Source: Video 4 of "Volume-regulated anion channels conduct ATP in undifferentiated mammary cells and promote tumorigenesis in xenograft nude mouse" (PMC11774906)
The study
The authors image ATP released by breast cell lines and primary mouse mammary cells in real time, using luciferin-luciferase in the bath, which emits light where ATP is present. They test how culture treatments, channel blockers and gene knockdown affect it.

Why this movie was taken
It shows MCF10A cells, a non-carcinogenic human breast epithelial line, treated with cholera toxin (100 ng/mL, 7 h) and then given 30% hypotonic solution (218 mosm; normal medium 303 mosm). Untreated sister cultures are in a separate movie. Single panel: green is presumably the infrared-DIC view of the cells, and red/orange presumably the ATP luminescence; the colours are not explained. Images were acquired at 2 Hz and usually averaged over six frames. The printed clock runs from 00 to 600, probably in seconds. No scale bar is visible. The time of the solution change is not stated.

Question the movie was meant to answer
In cholera toxin-treated cells, when and where does ATP luminescence change around hypotonic stimulation, if at all?

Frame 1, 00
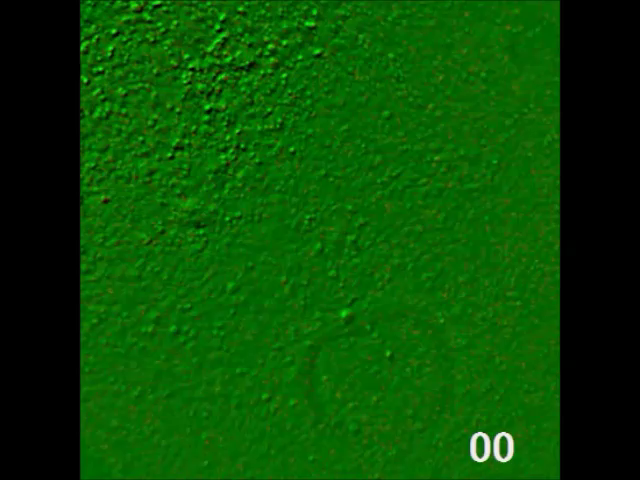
The MCF10A cells form an epithelial culture at rest, with no clear sign of ATP release. What is probably the luminescence channel holds only faint, scattered speckle, spread over smooth and textured areas alike, with no glowing cell or diffusing cloud; that pattern fits detector noise better than local secretion. One slightly stronger spot among the textured cells cannot be judged from a single frame.

These cells keep millimolar ATP inside and very little outside, where ectonucleotidases degrade it. In other epithelia, water entering in hypotonic medium stretches the membrane and opens ATP-permeable routes, such as volume-regulated anion channels or hemichannels, or drives vesicle exocytosis; the released ATP then signals to neighbours through P2 receptors. Here, luciferase in the bath would turn any released ATP into light, marking where and when it escapes.

Cholera toxin is known to lock Gsα in its active state, raising cAMP, and seven hours allows for changes in gene expression as well as signalling. The test is whether such primed cells release ATP when osmolarity falls from 303 to 218 mosm. Rounded, granular relief is strongest in one corner, probably where cells are crowded or heaped, though uneven focus or illumination could contribute.

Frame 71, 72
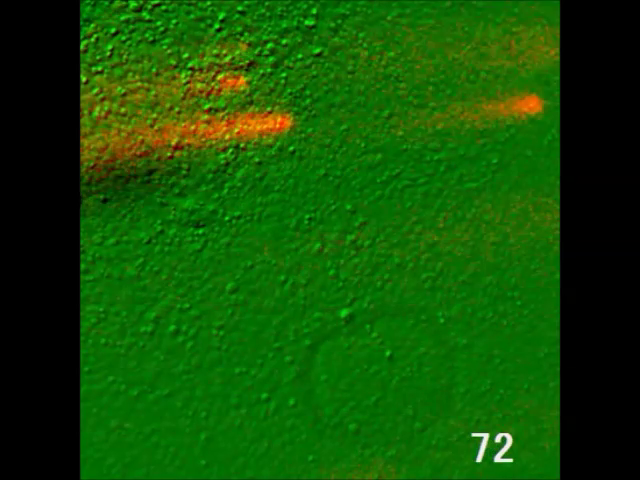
A few MCF10A cells, or small groups of them, have begun releasing ATP within seconds of what is probably the new solution arriving, while most of the culture stays silent. No local luminescence rises above the speckle through 63. By 66 a compact, nearly round site lights up in the crowded region, with a fainter one at its corner. More join by 69, and by 72 there are three distinct sources, two in or beside the crowded region and one in the smoother area. Each is now sharp at one end and fades into a plume, all trailing the same way, so bath flow is probably carrying ATP off point sources. The long tails therefore mark ATP transport, not rows of active cells. Fainter headless bands may come from sources outside the view.

A dark shadow appears at 60, stays in place to 66, then sweeps across the culture by 72 in the direction of the plumes, so it is probably something carried in with the solution. Resting speckle also thins between 51 and 60, as dilution would do. The first site fires about 6 s after the shadow appears and before its sweep, so strong flow is not obviously required. Channel opening or exocytosis of ready vesicles fits so fast an onset. Rupture of fragile cells fits too: in A549 cells, lytic bursts start almost at once after hypotonic shock, whereas diffuse non-lytic release lags by minutes (PMC8307140). The stronger spot noted at 00 stays a fixed dark speck and does not become a source.

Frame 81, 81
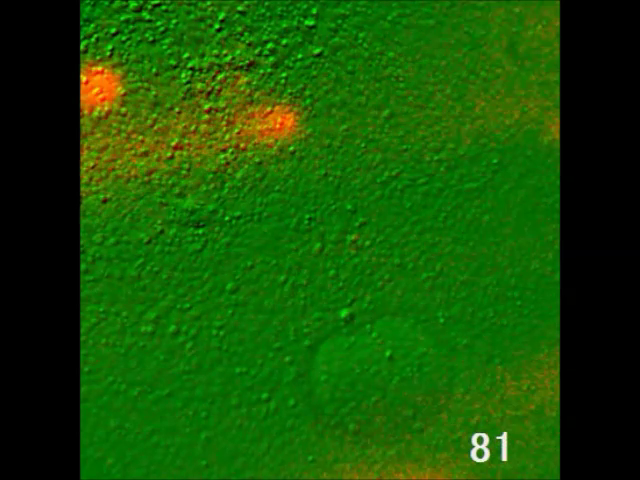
ATP release is proving brief and asynchronous: individual sources shut down while a new one starts. The source in the smoother area and the smaller one in the crowded region fade almost completely by 81, whereas the strongest persists. A new site in the crowded region, barely visible at 78, is intensely bright at 81, so release there rises within about 3 s.

The surviving plume broadens and loses its long tail, and the new halo is nearly round, so bath flow has probably slowed and ATP now spreads mainly by diffusion. Slower flow should wash away less ATP, so the fading sources have probably cut their output. Ongoing shear also becomes a weaker explanation for the newcomer. Swelling-triggered channel opening or exocytosis fits, but one cell bursting could look the same; no lysis is discernible. ATP-induced release is possible too, though most plume-bathed cells stay silent. Growing haze at the opposite margin probably reflects sources outside the view.

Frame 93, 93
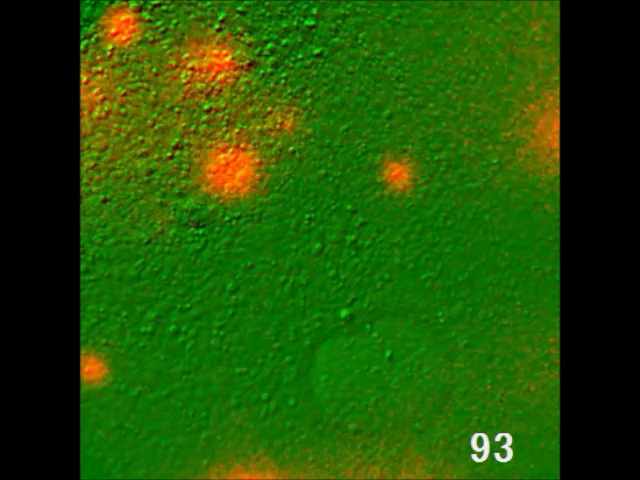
The MCF10A culture is recruiting new ATP-releasing sites faster than old ones fall silent, each firing its own brief burst. One crowded-region site emerges by 84. Another appears at 90, along with a faint spot in the smoother area, and both are much stronger by 93, when two further sites light up near the margins. Meanwhile the source that flared at 81 dims from 87 and is nearly gone by 93, so its burst lasted roughly 12 s; the older, strongest source also fades.

Halos stay nearly round as recruitment rises, further weakening shear as the driver. The new sites are scattered without a travelling front, which probably means that cells reach their swelling threshold at different times; relay by dilute ATP remains possible. Self-ending bursts would fit transient channel opening or exhaustion of a vesicle pool, but also a leak emptying one cell. Cell relief persists beneath the faded source, giving no sign of gross lysis, though a small rupture could be missed. Two sources at the far margins, bright by 84 and 87 and already dimming at 93, show that some of the earlier haze came from cells at or beyond the edge of view.

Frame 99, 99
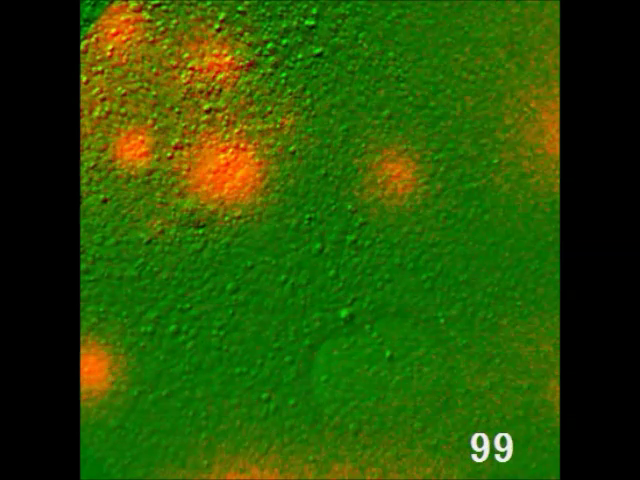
The MCF10A culture keeps adding ATP-releasing sites, and the established sites now separate into short pulses and sustained release. A crowded-region site that is silent at 96 is bright and compact by 99, again switching on within about 3 s.

The smoother-area site loses its bright core as its halo widens, already by 96. This is what a finished pulse diffusing away would do, so most of its ATP probably escaped in only a few seconds. The largest crowded-region source also widens but stays bright at its centre, and the margin source on the same side grows, so both are probably still releasing. Older sites fade while haze builds between them, probably pooled ATP outrunning washout and breakdown.

The newcomer lies in that haze, so P2-receptor relay is possible. However, cells closer to the largest source stay silent, which favours differing cell thresholds over a simple dose-dependent relay. Cell relief persists under the halos, still showing no gross lysis.

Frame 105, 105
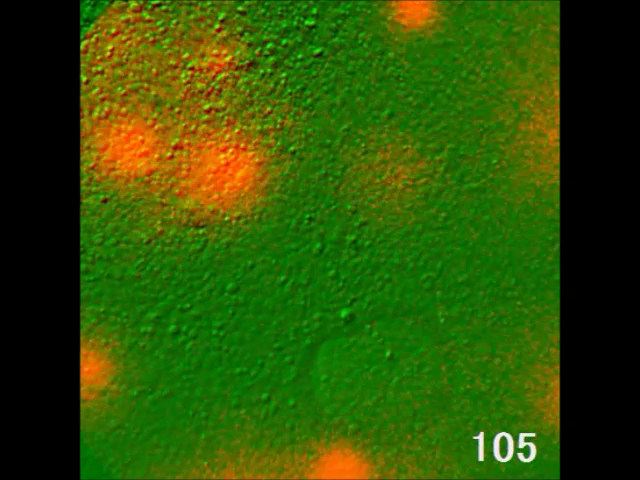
ATP release keeps moving to new cells across the MCF10A culture, with two more sites switching on as older ones run down. Both appear at 102 on opposite margins and grow by 105. One lies beside older haze, but the other arises where almost no luminescence was visible at 99. A relay from the visible sources therefore seems unnecessary for that site, although ATP from outside the view or too dilute to detect could still act. Cells probably reach their own swelling threshold at different times.

The crowded-region newcomer widens sharply by 102 and only slightly by 105, as expected when ATP diffuses from a small source. Its centre stays bright, so release may be continuing. The smoother-area site has thinned to a faint haze, supporting a finished pulse, and the corner source in the crowded region has largely faded. The largest source still holds a bright centre, which favours sustained output, with cell relief still visible beneath it. The side-margin source that was growing now dims slightly.

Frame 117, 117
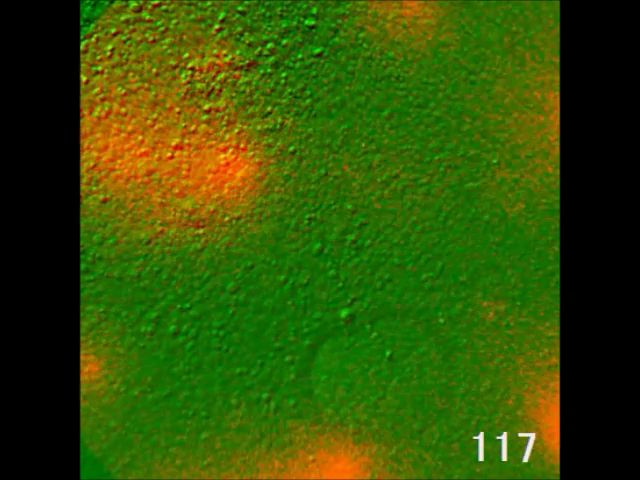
Most of the active MCF10A sites are now ending their release, and recruitment has slowed. The crowded-region site that switched on at 99 loses its bright core by about 111 and by 117 has spread into a broad haze. The sustained output suspected at 105 was therefore probably a pulse of roughly 10 s, with its ATP now diluting by diffusion. One of the two margin sites that appeared at 102 also fades, while the other stays bright at its centre as its halo widens.

The largest source keeps a compact core at one end of the merged haze, so it is probably still releasing. The lopsided haze could be its neighbour's ATP or slow bath drift. Fresh release is limited to a margin source that strengthens from 114 and a faint spot in the smoother area from 111. Cells within the merged haze show no new bright focus, which further weakens ATP-driven relay, though desensitised P2 receptors could also keep them quiet. Cell relief remains visible at the spent site, without obvious gross lysis.

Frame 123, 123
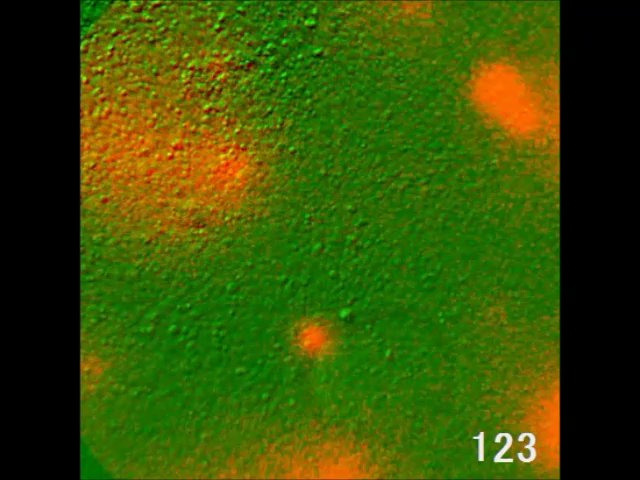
ATP release flares up again in the MCF10A culture, so the slowing noted at 117 was only a brief lull. Two sites that were silent at 117 switch on by 120. One, at the edge of older haze near the side margin, is already bright; the other, in the smoother area, is faint and becomes a compact round source by 123.

The site near the margin grows by 123 into an elongated, saturated patch reaching toward that haze. Bath flow is an unlikely cause, because the other newcomer stays nearly round. A second cell has probably fired beside the first, although one strong, irregular source is possible. If there are two, local P2-receptor relay regains some support here, but neighbours sharing a similar swelling threshold would look the same. The isolated newcomer needs no visible ATP source to trigger it.

Meanwhile the largest crowded-region source weakens and several margin sources fade, so even the longest release is running down, still without obvious gross lysis.

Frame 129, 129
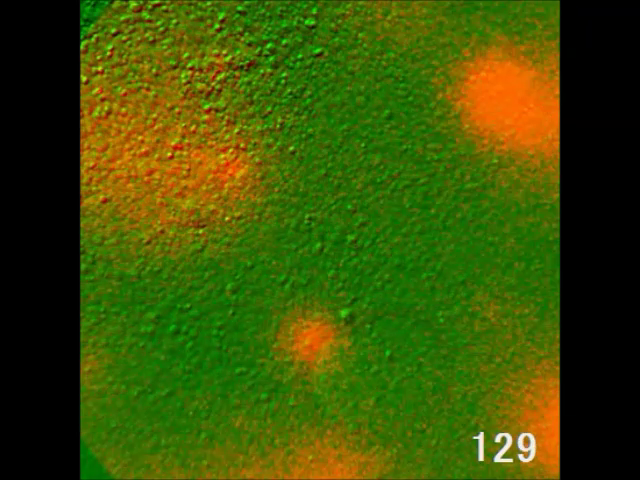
No new MCF10A site clearly switches on here. The two sites that fired at 120 now differ mainly in how much ATP they let out. The patch near the side margin widens strongly by 126 and more slowly by 129, rounding off its elongated shape. This is how ATP from one irregular source, or from two neighbouring cells, would merge by diffusion. Its signal is saturated, so continuing release cannot be told from a large pulse spreading out.

The isolated site in the smoother area also widens, but its core dims and its halo stays small. At the same age, it has therefore probably released far less ATP, perhaps from a single cell whose pulse is already waning.

Cells just outside the growing patch show no new focus despite the ATP reaching them, so the relay suggested at 123 gains no support, though saturation could hide sources inside. Elsewhere, the largest crowded-region source shrinks to a weak core and several margin sources fade, consistent with falling output and dilution.

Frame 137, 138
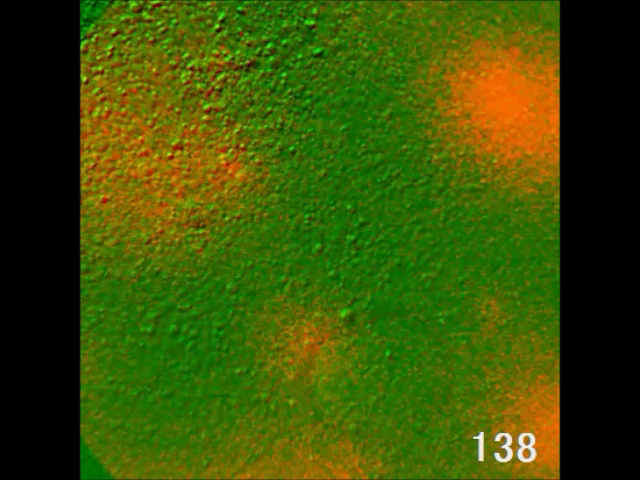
ATP release in the MCF10A culture is subsiding again: established sites run down and no cell clearly takes over. The isolated site in the smoother area dims sharply between 135 and 138, when a wider haze surrounds only a weak focus. Having fired at 120, this site probably gave one main pulse of about 15 s, its ATP now diluting by diffusion, with little release continuing. Cell relief shows through the haze, without obvious gross lysis.

The patch near the side margin also dims and frays at its edges as it spreads, coming out of the saturation that hid its output at 129. Its release has therefore probably ended or dropped sharply, although the still-bright centre could include some continuing leak. The largest crowded-region source is down to a small core, and the other margin sources weaken.

The faint spot in the smoother area, near the side margin, is still in place nearly 30 s after it appeared at 111. A finished pulse should have blurred away, so a cell there is probably leaking ATP slowly and weakly, unlike the sites that burst.

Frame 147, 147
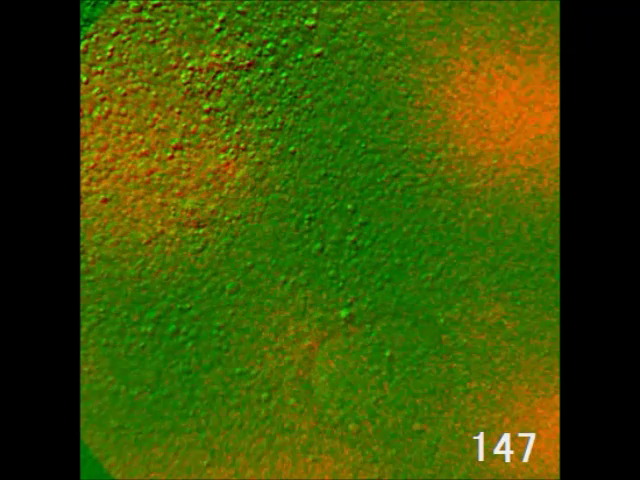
No MCF10A cell starts a new burst over this interval, and the last strong site is now shutting off. The patch near the side margin loses its saturated centre, most clearly between 141 and 144, and by 147 is a grainy haze without a compact core. A continuing point leak should keep a peak at its source, so the leak left open at 138 has probably ended or become very small, leaving ATP to dilute and be degraded by ectonucleotidases. Cell relief shows through, without obvious gross lysis.

The isolated smoother-area site still has a weak focus at 141, then blurs by 147. Two other weak foci do persist: the spot near the side margin and a small core at the largest crowded-region source. Slow leaks therefore continue beneath the quiet.

ATP luminescence has also spread over nearly the whole field, including areas far from any burst, while the corners outside the luminescence field stay dark. Pooled burst ATP probably supplies most of this, perhaps with low, widespread release through volume-regulated channels. The loss of bursts could reflect channel closure, depleted vesicles or volume recovery, but another lull is possible.

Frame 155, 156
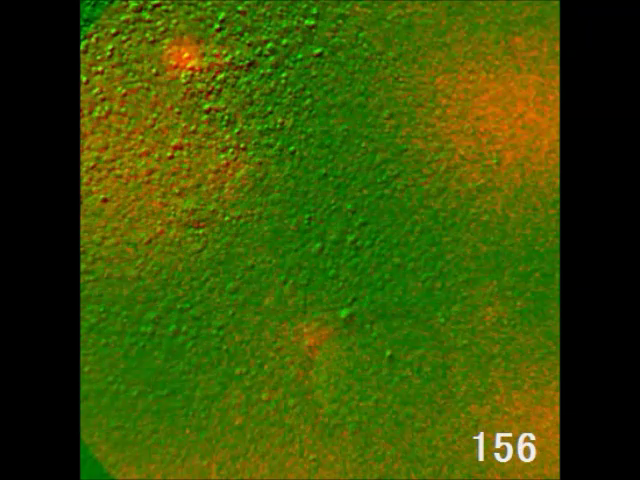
ATP release restarts in the MCF10A culture, so the quiet up to 147 was another lull and the response had not run out. About half a minute after the last clear recruitment, a small focus appears by 153 in the smoother area, at the very spot where the isolated site fired at 120, within about one cell's width. The same cell has therefore probably fired again, though an immediate neighbour cannot be excluded. Its second release is weaker and by 156 is slightly broader but no brighter. A repeat is hard to square with one rupture emptying a cell; partly refilled stores or a reopened channel fit better, although a membrane tear that reseals and reopens is possible.

A stronger site in the crowded region is silent at 153 and bright by 156, repeating the switch-on within about 3 s. Both sites fire while pooled ATP around them is falling or steady, which argues against a rising ATP wave as the trigger and favours late swelling thresholds, though delayed P2 signalling remains possible, as does rupture for the crowded-region site.

The patch near the side margin keeps thinning without a core, supporting ended release there with dilution and breakdown.

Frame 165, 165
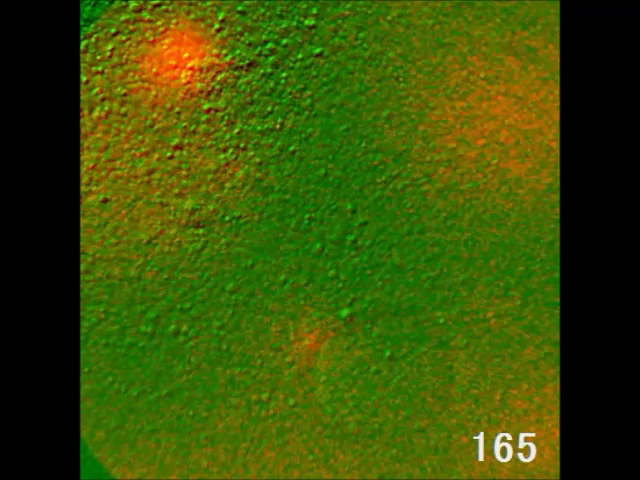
One crowded-region site now dominates ATP release while the rest of the MCF10A culture runs down. The site already lit at 156 becomes much brighter and wider by 159, so its output kept climbing for a few seconds after switch-on. This fits channels or vesicles being recruited progressively, or a second cell joining, better than one instantaneous spill. The halo spreads further by 162 and turns softer and slightly dimmer by 165, as diffusion begins to outpace supply, although the bright centre suggests some release continues. No distinct new source lights up around it, again giving no sign of relay, and cell relief persists beneath without obvious gross lysis.

The refired smoother-area site brightens slightly to 159–162 and keeps its weak focus to 165. One brief spill should have blurred away, so this second episode is more probably a slow leak or repeated small releases, about 12 s long so far. Pooled ATP near the side margin and in the crowded region continues to thin, consistent with dilution and breakdown.

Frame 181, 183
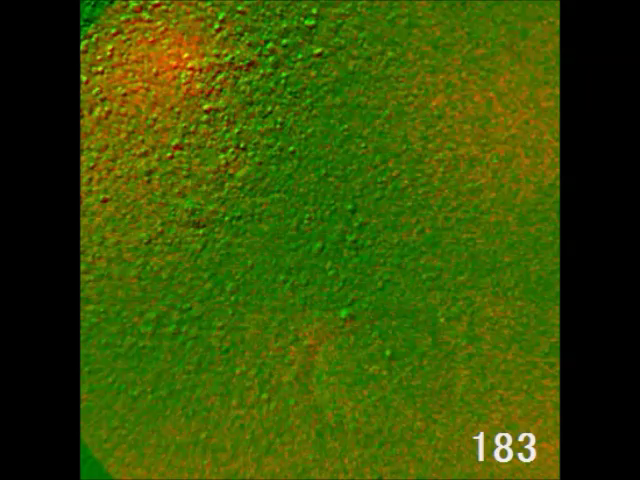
No MCF10A cell clearly starts releasing ATP over this interval, and the two main remaining sites are running down. The crowded-region site keeps a bright centre to about 171, then softens steadily until, by 183, only a weak core remains in a broad haze. Its core outlasts that of the crowded-region site that fired at 99, so release probably tapered over 15 s or more, as gradual channel closure or a draining ATP store would produce. Heaped cells could also slow ATP's escape, so the weak core does not prove continuing release. Rounded relief reappears through the thinning haze, without obvious gross lysis.

The smoother-area site keeps its focus through 168 and dims clearly from 171, so its second episode lasted mainly about 15 s; a very weak focus remains, as a small residual leak would leave. Side-margin ATP keeps thinning through dilution and probably ectonucleotidase breakdown.

Recruitment has paused for about 27 s, similar to the previous lull, so this need not be the end of the response.

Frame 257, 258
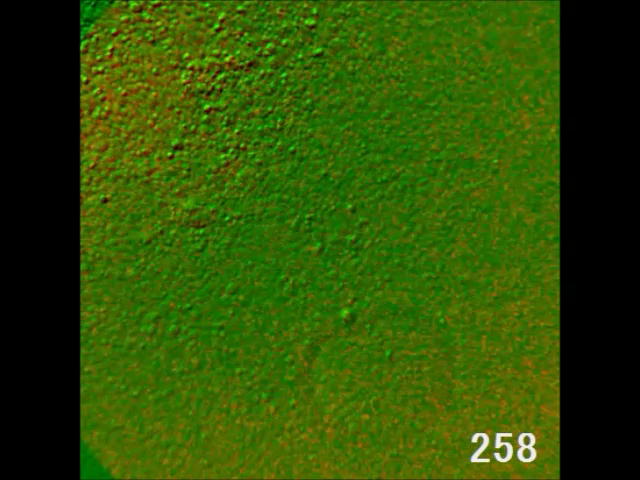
Burst-like ATP release in the MCF10A culture is tapering, with one more strong pulse in the crowded region and then no new site. The old crowded-region site has lost its core by 195. A separate site several cell widths away, silent at 207, is faint at 210 and bright by 213. It fades to haze without a sharp core by 234 and is almost gone by 258, so its main output probably ended within about 25 s, followed by dilution and breakdown.

A different cell or small group therefore fired, while ATP around it was falling; this again fits a late swelling threshold better than a rising ATP wave, though delayed P2 signalling or a small rupture remains possible. The pause before it, about 54 s, is longer than the earlier lulls, as expected if few responsive cells remain or swollen cells are recovering volume.

The smoother-area site keeps a very weak focus until about 207, and a small core persists at the largest crowded-region source. The culture is also not free of ATP: side-margin haze has cleared, but diffuse luminescence covers the whole field far above its level at 60. Some of it lies far from any burst, so spreading pooled ATP or weak, widespread release must maintain it. Relief at the spent sites shows no obvious gross lysis.

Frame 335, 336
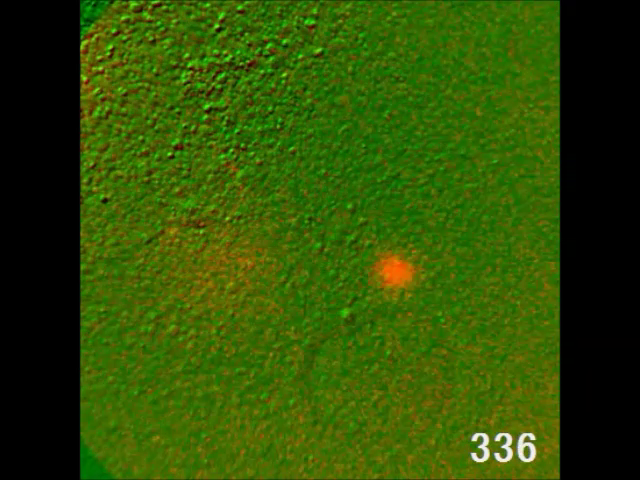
Burst-like ATP release is now sparse, but it has not ended: after a quiet stretch through 300, two separate MCF10A sites fire one after the other. About 93 s after the last recruitment, a site at the border of the crowded and smoother areas appears faintly at 303 and is bright and round by 306. It keeps a bright centre to about 312, is a broad haze without a sharp core by 324 and a thin veil by 336, so most of its ATP probably left in one pulse of about 10 to 15 s, then diluted.

A second site, in the smoother area, is at most faint at 333 and compact and bright by 336, again switching on within about 3 s. The cells between the two stay dark, so a simple ATP relay is unlikely, though ATP too dilute to detect could act.

Some four minutes after release began, swelling has probably peaked, and in other epithelia volume recovery would be under way. Late swelling thresholds therefore become a less secure explanation; spontaneous release, delayed cAMP-primed exocytosis or rupture of single cells also fit. Diffuse luminescence barely falls before these pulses, so ATP is still present across the culture. Cell relief under the spent site shows no obvious gross lysis.

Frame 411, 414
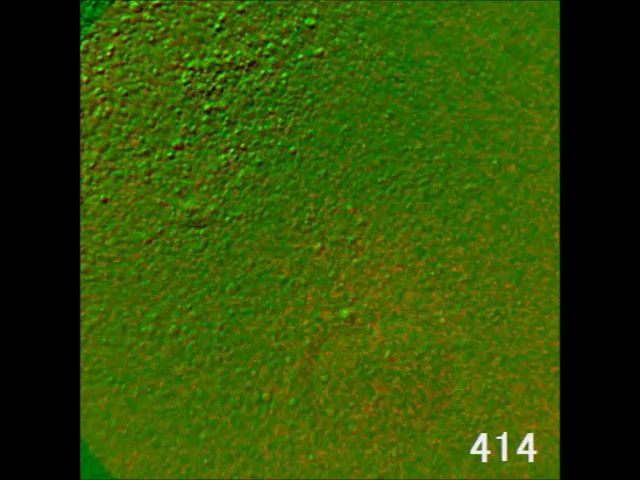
The smoother-area site completes the largest late ATP pulse, and no other MCF10A cell clearly follows. Its halo roughly doubles in radius by 348 while the centre stays bright, so the site kept releasing after 336 and did not spill everything at switch-on. The bright centre lasts about 20 s, to about 357; by 375 only a weak centre remains in a much wider halo. Output probably fell sharply between 357 and 375, as channel closure, a spent vesicle pool or one draining cell would produce.

The remaining ATP thins to a veil by 387, but at 414 luminescence over the site is still about twice its level before the pulse, so clearance by dilution and ectonucleotidases is slow. Diffuse luminescence across the field rises as the pulse spreads, showing how one site can feed the shared pool. Neighbours bathed in this large pulse show no sustained new focus, again arguing against a simple relay. Cell relief reappears beneath, without obvious gross lysis, though a small rupture remains possible.

Recruitment has paused for about 78 s, slightly less than the longest earlier lull, so the response may be nearly over but another late pulse is possible.

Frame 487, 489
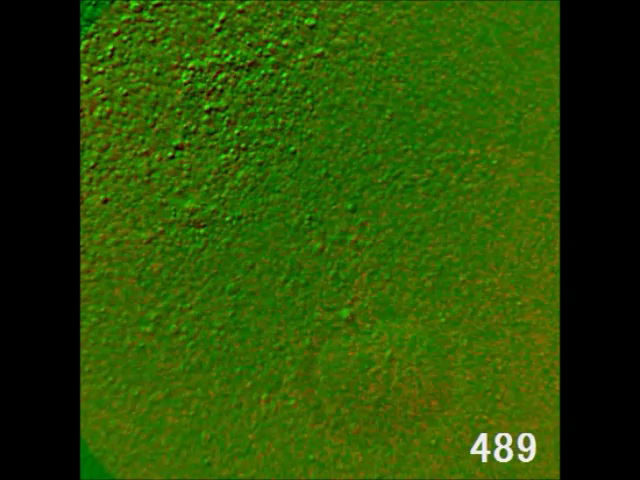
No MCF10A cell starts a new ATP burst, and the ATP left by the last large pulse keeps disappearing. Haze around that smoother-area site thins gradually from 414 and by 489 is close to its level before the pulse. The slow, even loss without a bright focus there fits dilution and ectonucleotidase breakdown with no continuing supply.

The culture is not silent in the stricter sense. Diffuse ATP luminescence still covers the field far above its resting level, and a small, weak focus persists at the largest crowded-region source, which fired at 90. No focus stood there before it fired, even under earlier haze, so a cell at that site is probably still leaking a little ATP.

Recruitment has now paused for about 153 s, well beyond the earlier lulls, which strengthens the case that bursting is ending, although a small, brief release could go undetected. Cells may have recovered volume and closed their release routes, or the few responsive ones may have spent their releasable ATP; these frames cannot separate the two. Whether the bath is still hypotonic is not stated, so adaptation cannot be assumed. Failing luciferase is less likely, since it reported a strong pulse at 336–348. Cell relief persists at the spent site, without obvious gross lysis.

